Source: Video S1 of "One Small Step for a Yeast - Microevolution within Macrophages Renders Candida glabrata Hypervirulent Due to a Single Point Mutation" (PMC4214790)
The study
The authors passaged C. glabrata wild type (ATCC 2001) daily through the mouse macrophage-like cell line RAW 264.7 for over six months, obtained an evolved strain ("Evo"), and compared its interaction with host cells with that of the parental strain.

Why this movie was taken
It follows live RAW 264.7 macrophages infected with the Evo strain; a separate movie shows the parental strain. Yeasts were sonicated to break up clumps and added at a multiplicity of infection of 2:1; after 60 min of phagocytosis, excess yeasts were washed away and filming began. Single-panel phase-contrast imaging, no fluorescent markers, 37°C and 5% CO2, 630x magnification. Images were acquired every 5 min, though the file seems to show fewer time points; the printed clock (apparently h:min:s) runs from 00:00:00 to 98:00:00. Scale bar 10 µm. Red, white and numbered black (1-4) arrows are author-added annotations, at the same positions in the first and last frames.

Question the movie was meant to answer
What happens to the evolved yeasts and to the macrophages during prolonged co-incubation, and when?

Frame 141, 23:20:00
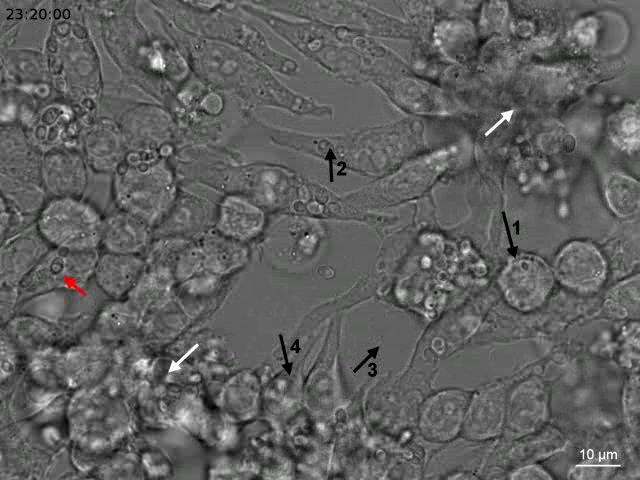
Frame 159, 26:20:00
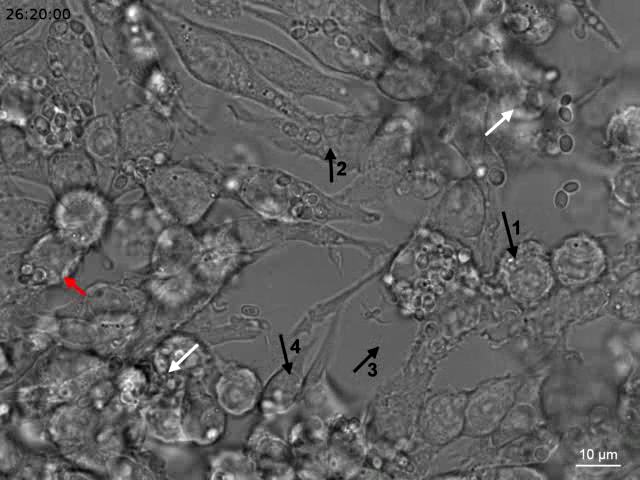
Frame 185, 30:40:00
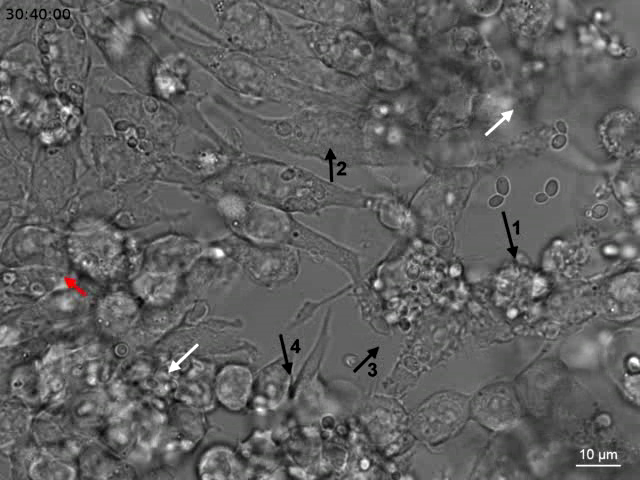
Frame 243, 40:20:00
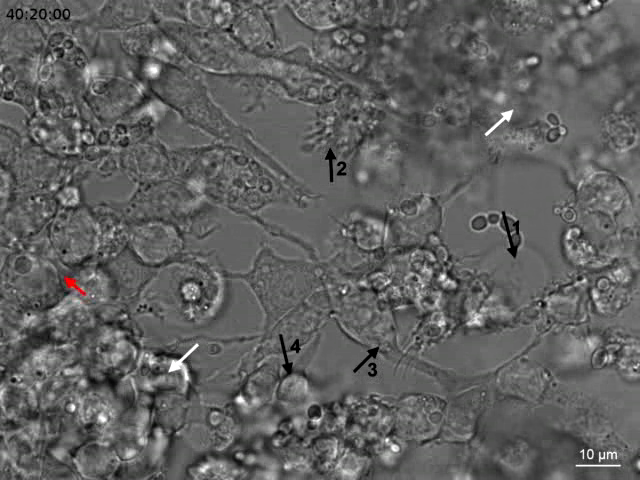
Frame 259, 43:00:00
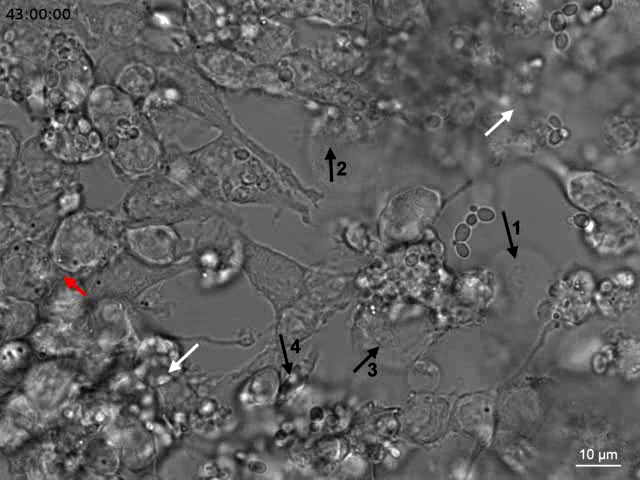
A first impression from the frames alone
Visible yeast load is a poor predictor of when a macrophage dies. Seen: apparently unloaded cells fail from 22 h, yet the host carrying about five yeasts stays spread until 51:40 and the loaded host at the lower white arrow lasts until about 64:20. Both groups bleb, and several cells in each then balloon. Inference: a shared or paracrine stress is as plausible as yeasts filling and bursting the host. Early extracellular growth might turn a containment phenotype into a toxic or starving environment. Hidden yeasts and sampling by eye limit this.

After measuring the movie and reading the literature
Macrophages without visible yeast die early too
At about 20-30 hours some macrophages in which no yeast can be seen die, both in the one film of the evolved yeast (4-5 cells counted) and in the one film of the ordinary yeast (about 10 cells), so these early deaths cannot be put down to the evolved strain without an uninfected control.

What cannot be tested comes first: no uninfected, killed-yeast or replicate movie exists, there is one focal plane and one field per strain, and dye for death is absent. The cause of the early deaths, and whether load predicts death, therefore stay open.

The events that the first reader named are real. Two Evo-movie cells without visible yeast bleb at 22:00-22:10, a host with 6-8 yeasts collapses at 51:30-52:00, and the host at the lower white arrow at 64:20-65:00. A host with more than 20 yeasts outlives two round neighbours by about 14 h, but one neighbour probably carried a yeast. The general claim is not established: 10 hand-picked cells give rho=0.24, p=0.5, and some unloaded cells live to beyond 73 h and about 90 h.

The comparison movie changes the reading. With the parental strain about 10 cells bleb between 19:40 and 25:30; of 4 followed close up, 3 show no clear yeast and one has a doubtful ring. Hardly any free yeast is visible then. In the Evo movie 4-5 cells without visible yeast bleb at 22-28 h. Early death of such cells thus does not need the Evo strain or its outgrowth, in these two fields. Against a purely common background, bulk LDH is higher with Evo at 24 h.

Some early deaths follow division. In Evo, 2 of at least 4 divisions were followed by blebbing 40-70 min later; the parental movie has one clear pair and one probable pair. But at least 2 Evo divisions had surviving daughters, and 2 parental and 2 Evo cells died with no division seen. This is a small lead, not a rule.

A later wave differs between the films: field activity half-falls at about 61 h for Evo and about 135 h for the parental strain. The paper's LDH is similar for the strains at 48 h, which fits poorly with a parental field still at plateau at 50 h; assay and field may differ. Parental macrophages stay active about 40 h beside free yeast, against immediate toxicity.

The passages read describe bursting and bulk damage and do not separate loaded from unloaded hosts. The nearest opened paper reports that burden speeds C. glabrata exit; another describes two-wave death with C. albicans. What is left is a caution: damage in this assay can include early death of cells without visible yeast, with either strain.

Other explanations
1. Hidden yeasts and load-driven bursting. For: single plane; arrow-1 cell probably carries a yeast; ring at one parental sister; PMC12977481 reports that burden speeds exit; LDH is strain-dependent at 24 h. Against: the Evo sisters show no yeast in a clear view. About 20% for the early wave, 40% for loaded hosts later.
2. Starvation or toxic medium from extracellular growth. For: late field-wide Evo death; known in C. albicans (PMC7433900). Against: early deaths in the parental movie with hardly any free yeast; about 40 h of coexistence. Under 10% early, about 40% as a late contributor. Needs medium exchange or transwell; not available.
3. Light damage or ordinary culture death. For: similar clock window in both movies, sisters dying together. Nothing decisive against. About 45% early. Needs an uninfected movie; not available.
4. Infection-wide signal with either strain. Fits both movies, untested. About 25% early.

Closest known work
Nearest opened: PMC12977481 (passages), C. glabrata in human macrophages: bursting at 2-3 days, higher dose and burden give earlier escape. Same question at population level, pointing the other way. Left as new: only the note that cells without visible yeast also die early, with either strain, in one field each.
PMC7433900 (passages), C. albicans: early inflammasome death and later glucose-starvation death of macrophages. Same two-phase idea; other species, faster, mechanism tested.
PMC3430961 (abstract only): C. albicans hyphae block macrophage division; failed division, not death of yeast-free daughters.
PMC4099067 (abstract only): Fusarium blocks macrophage mitosis; same distinction.
PMC3291658 (abstract only): Cryptococcus, cell-cycle impairment and apoptosis of macrophages; different organism.

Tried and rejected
Automatic burst detection by local texture mostly picked up floating yeast, edges and debris; not used. Textured area over time: Evo shows no rise at 23-29 h although deaths are visible then; parental rises only from 0.14% (19 h) to 0.63% (25 h) and then stays at 0.3-0.4%; too insensitive to count deaths, and its late parental rise (from about 106 h) reflects yeast clusters. 'Often after dividing' as a headline: dropped, because divisions with survivors and deaths without division were both seen. 'Load does not predict death': not claimed, rho=0.24, p=0.5, n=10. Literature searches gave no direct match for death of yeast-free daughters.

